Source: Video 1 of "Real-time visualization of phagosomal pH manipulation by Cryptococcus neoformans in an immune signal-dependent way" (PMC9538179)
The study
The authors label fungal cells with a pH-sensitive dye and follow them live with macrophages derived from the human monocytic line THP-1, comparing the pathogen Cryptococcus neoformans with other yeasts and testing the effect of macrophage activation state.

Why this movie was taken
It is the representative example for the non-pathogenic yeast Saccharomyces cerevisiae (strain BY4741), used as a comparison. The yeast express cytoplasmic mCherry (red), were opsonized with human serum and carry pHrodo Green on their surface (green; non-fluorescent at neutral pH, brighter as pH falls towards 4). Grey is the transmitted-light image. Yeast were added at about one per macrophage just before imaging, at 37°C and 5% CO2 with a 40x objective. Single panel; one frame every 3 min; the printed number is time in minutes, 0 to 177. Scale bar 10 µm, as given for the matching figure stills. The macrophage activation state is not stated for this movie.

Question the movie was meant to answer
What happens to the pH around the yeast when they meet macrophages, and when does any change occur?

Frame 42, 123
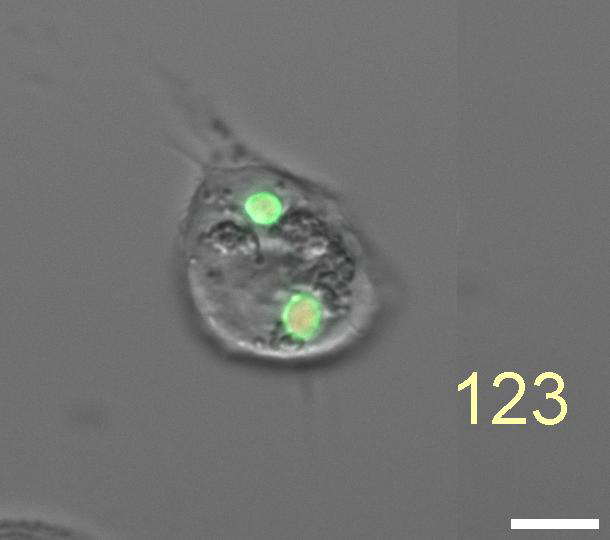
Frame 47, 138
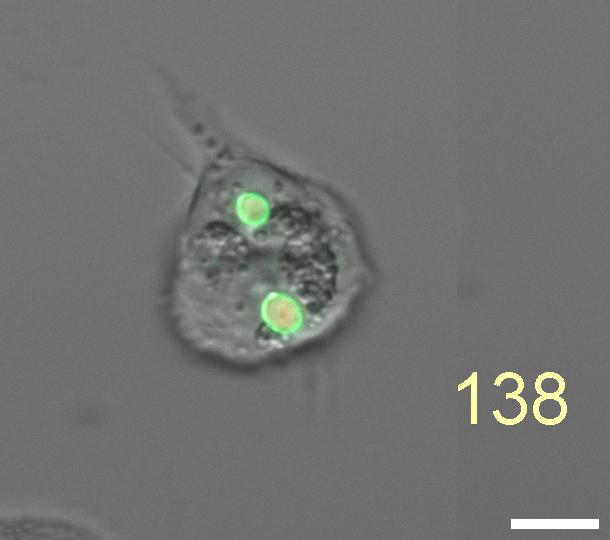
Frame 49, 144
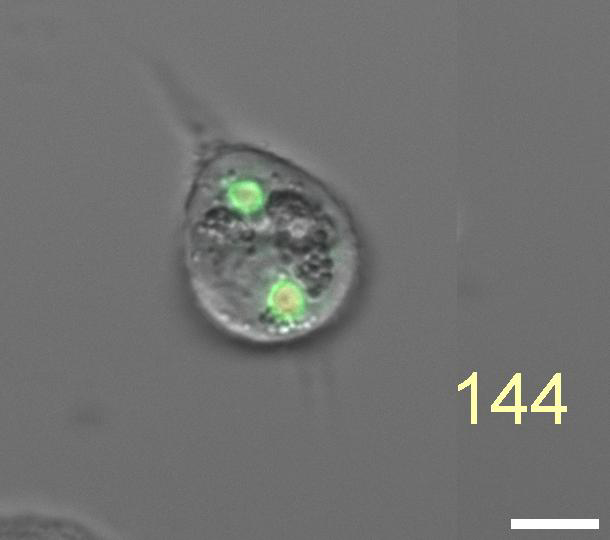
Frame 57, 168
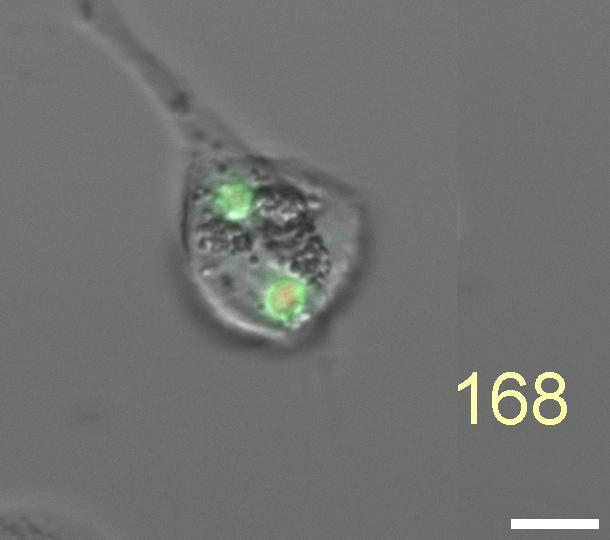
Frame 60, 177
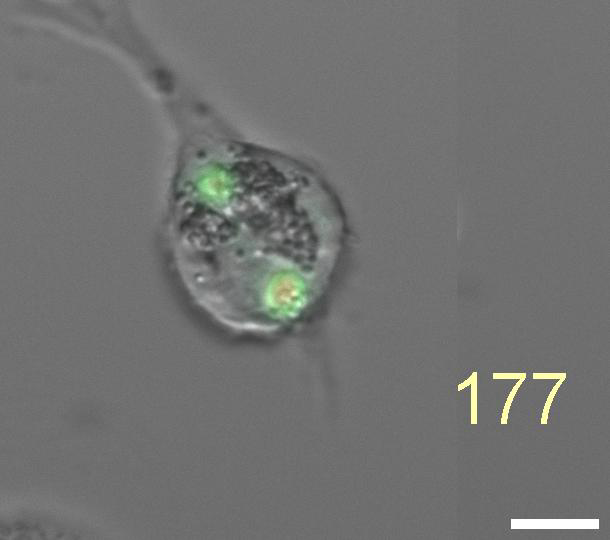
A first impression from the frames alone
PHrodo signal appears outside both phagosomes about 90 min after the first phagosome acidified. Seen: cytoplasm that was dark gains weak pHrodo patches among the vesicle clusters, with a hint near 126 min and a clearer signal from about 132, while both phagosomes stay bright. Known: pHrodo is dark at neutral pH, and phagosomes can shed material by fission into lysosomes. Inference: dye-bearing wall fragments, opsonins or cleaved labelled protein are leaving an intact-looking phagosome for other acidic compartments. That would be early phagosome resolution or wall shaving with no visible yeast lysis. Surface pHrodo would then report content export as well as pH, and would slowly lose its meaning as a phagosome pH probe.

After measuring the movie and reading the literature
Faint green appears outside swallowed yeast in macrophage
In the one macrophage filmed here, faint green patches became visible away from its two swallowed yeast about 80-90 minutes after the first yeast's compartment turned acidic; dye-carrying material moving into other vesicles is the likeliest cause, but this was not tested.

The tests that would settle the cause are missing: this movie has no adequate yeast-free macrophage, no lysosome marker, no pH-insensitive label and no raw data. What follows is one macrophage.

A THP-1 macrophage eats two pHrodo-labelled yeast, acidified at about 45 min and 84-90 min. The first reader saw weak green elsewhere in the cell late in the movie and proposed export of dye-bearing material.

The observation holds in 1 of 1 macrophage. Green minus blue isolates the dye overlay, with background exactly zero. Cytoplasm 30-45 px from any yeast is at 0.00-0.04 to 123 min, rises first at 126 min and is 0.4-1.0 from 141 min; the medium stays at zero. This is about 1% of ring brightness. A right-edge patch persists from 135 to 177 min, 42-62 px from the nearest ring, with a gap near zero in 14 of 15 frames. Ring blur should decline smoothly and cannot make it, although blur widens the close halos after about 153 min.

The floor is clipped and the cell contracts as the signal emerges (44,000 to 33,500 px), so "about 90 min" is when the signal became visible. Blocks of 1.8 um prevent assigning it to vesicles. Phagosome sums show no loss separable from defocus.

Two of four other movies with acidified yeast show something similar. In Video 7 the infected cell rises to 2-5 levels above background 25-40 px from the yeast, while late yeast-free neighbours stay at -0.2 to 1.2; the signal falls with distance. Video 6 has separate green spots, but its spread is early, fades, and is partly halo and uneven background. Videos 2 and 5 show essentially none; Video 4, never acidified, shows none. None is S. cerevisiae.

The likeliest explanation is labelled material reaching other acidic compartments (about 50%), with autofluorescence unmasked by rounding next (about 25%). Wall shaving or early resolution is inference: both rings persist.

The parts of the source paper that I read do not report it; Fig. 1A shows 156 min without comment. Figs 2-4 and S2-S4 were not opened. The nearest known work uses dispersal of prey label into phagosome-derived vesicles as a readout of phagosome resolution; related reviews and reports cover tubulation and extracellular release of content, there without cytosolic signal. What is left as new is a faint single example with pHrodo on persisting yeast, useful as a caution about the probe.

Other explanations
1. Macrophage autofluorescence (light damage, or rounding and thickening) crossing the clipped floor: about 25%. For: area drop as the signal emerges; in Video 7 a rounded yeast-free cell is brighter than its surroundings in early frames, and neighbours reach +1.3 to +1.7 in frames 21-25. Against: Video 7 neighbours do not rise late; Video 4's cell stays at 0. The main movie has no adequate yeast-free cell: the bottom-left sliver reads 0.00 but barely enters the frame.
2. Out-of-focus light: about 12% as the whole explanation. It explains the wider close halo after frame 52 and perhaps the bridge between phagosomes, and part of Videos 6 and 7. Against: the isolated right-edge maximum from frame 46, before the large blur.
3. Free dye left from labelling and taken up by fluid-phase endocytosis: about 8%. The clipped background cannot exclude it; Video 7 neighbours in the same medium argue against it there.
4. Codec or display artefact: about 5%. Block edges are codec, but presence in 15 frames in a moving cell and zero outside argue against it.

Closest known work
Nearest: PMC7984381 (opened), methods guide with a section on cytosolic dispersion of phagosome-derived vesicles, where prelabelled prey dye spreading through the cytoplasm is a proxy for phagosome resolution. Same: prey label leaving the phagosome into small compartments. Differs: degradable prey (red cells, apoptotic cells) and pH-insensitive dyes. Left as new: only that a similar faint spread is visible with pHrodo on yeast whose rings persist, within about 90 min, in one macrophage.
PMC9813420 (opened): review of tubulovesicular phagolysosome breakdown after prey is degraded (cites Levin-Konigsberg 2019 and Lancaster 2021, not opened). Differs: here both rings persist.
PMC9163141 (opened): pHrodo-labelled fixed S. cerevisiae and beads in mouse macrophages; soluble content is released outside with transient neutralization and no detectable cytosolic signal for the lumen dye. Same: content leaves a retained particle. Differs: release is extracellular. Its lack of cytosolic signal is no support for the export reading.
Other hits were seen as titles and openings only; none describes pHrodo-yeast redistribution.

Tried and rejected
Pure halo explanation: rejected for the right-edge patch only. Display-offset change in the main movie: background stays 0. Mass balance from the phagosomes: inconclusive; the top one's fall coincides with defocus, and an export near 1% would be undetectable. First Video 7 comparison did not exclude green yeast pixels; replaced by distance-banded a check, in which frames 1 and 5 could not be segmented. A check returned no output. Video 5 frame 1 gave 1.5 and 1.3 before any uptake, so isolated values of that size can arise without export. Matching patches to vesicle clusters: not possible at chroma-block resolution.

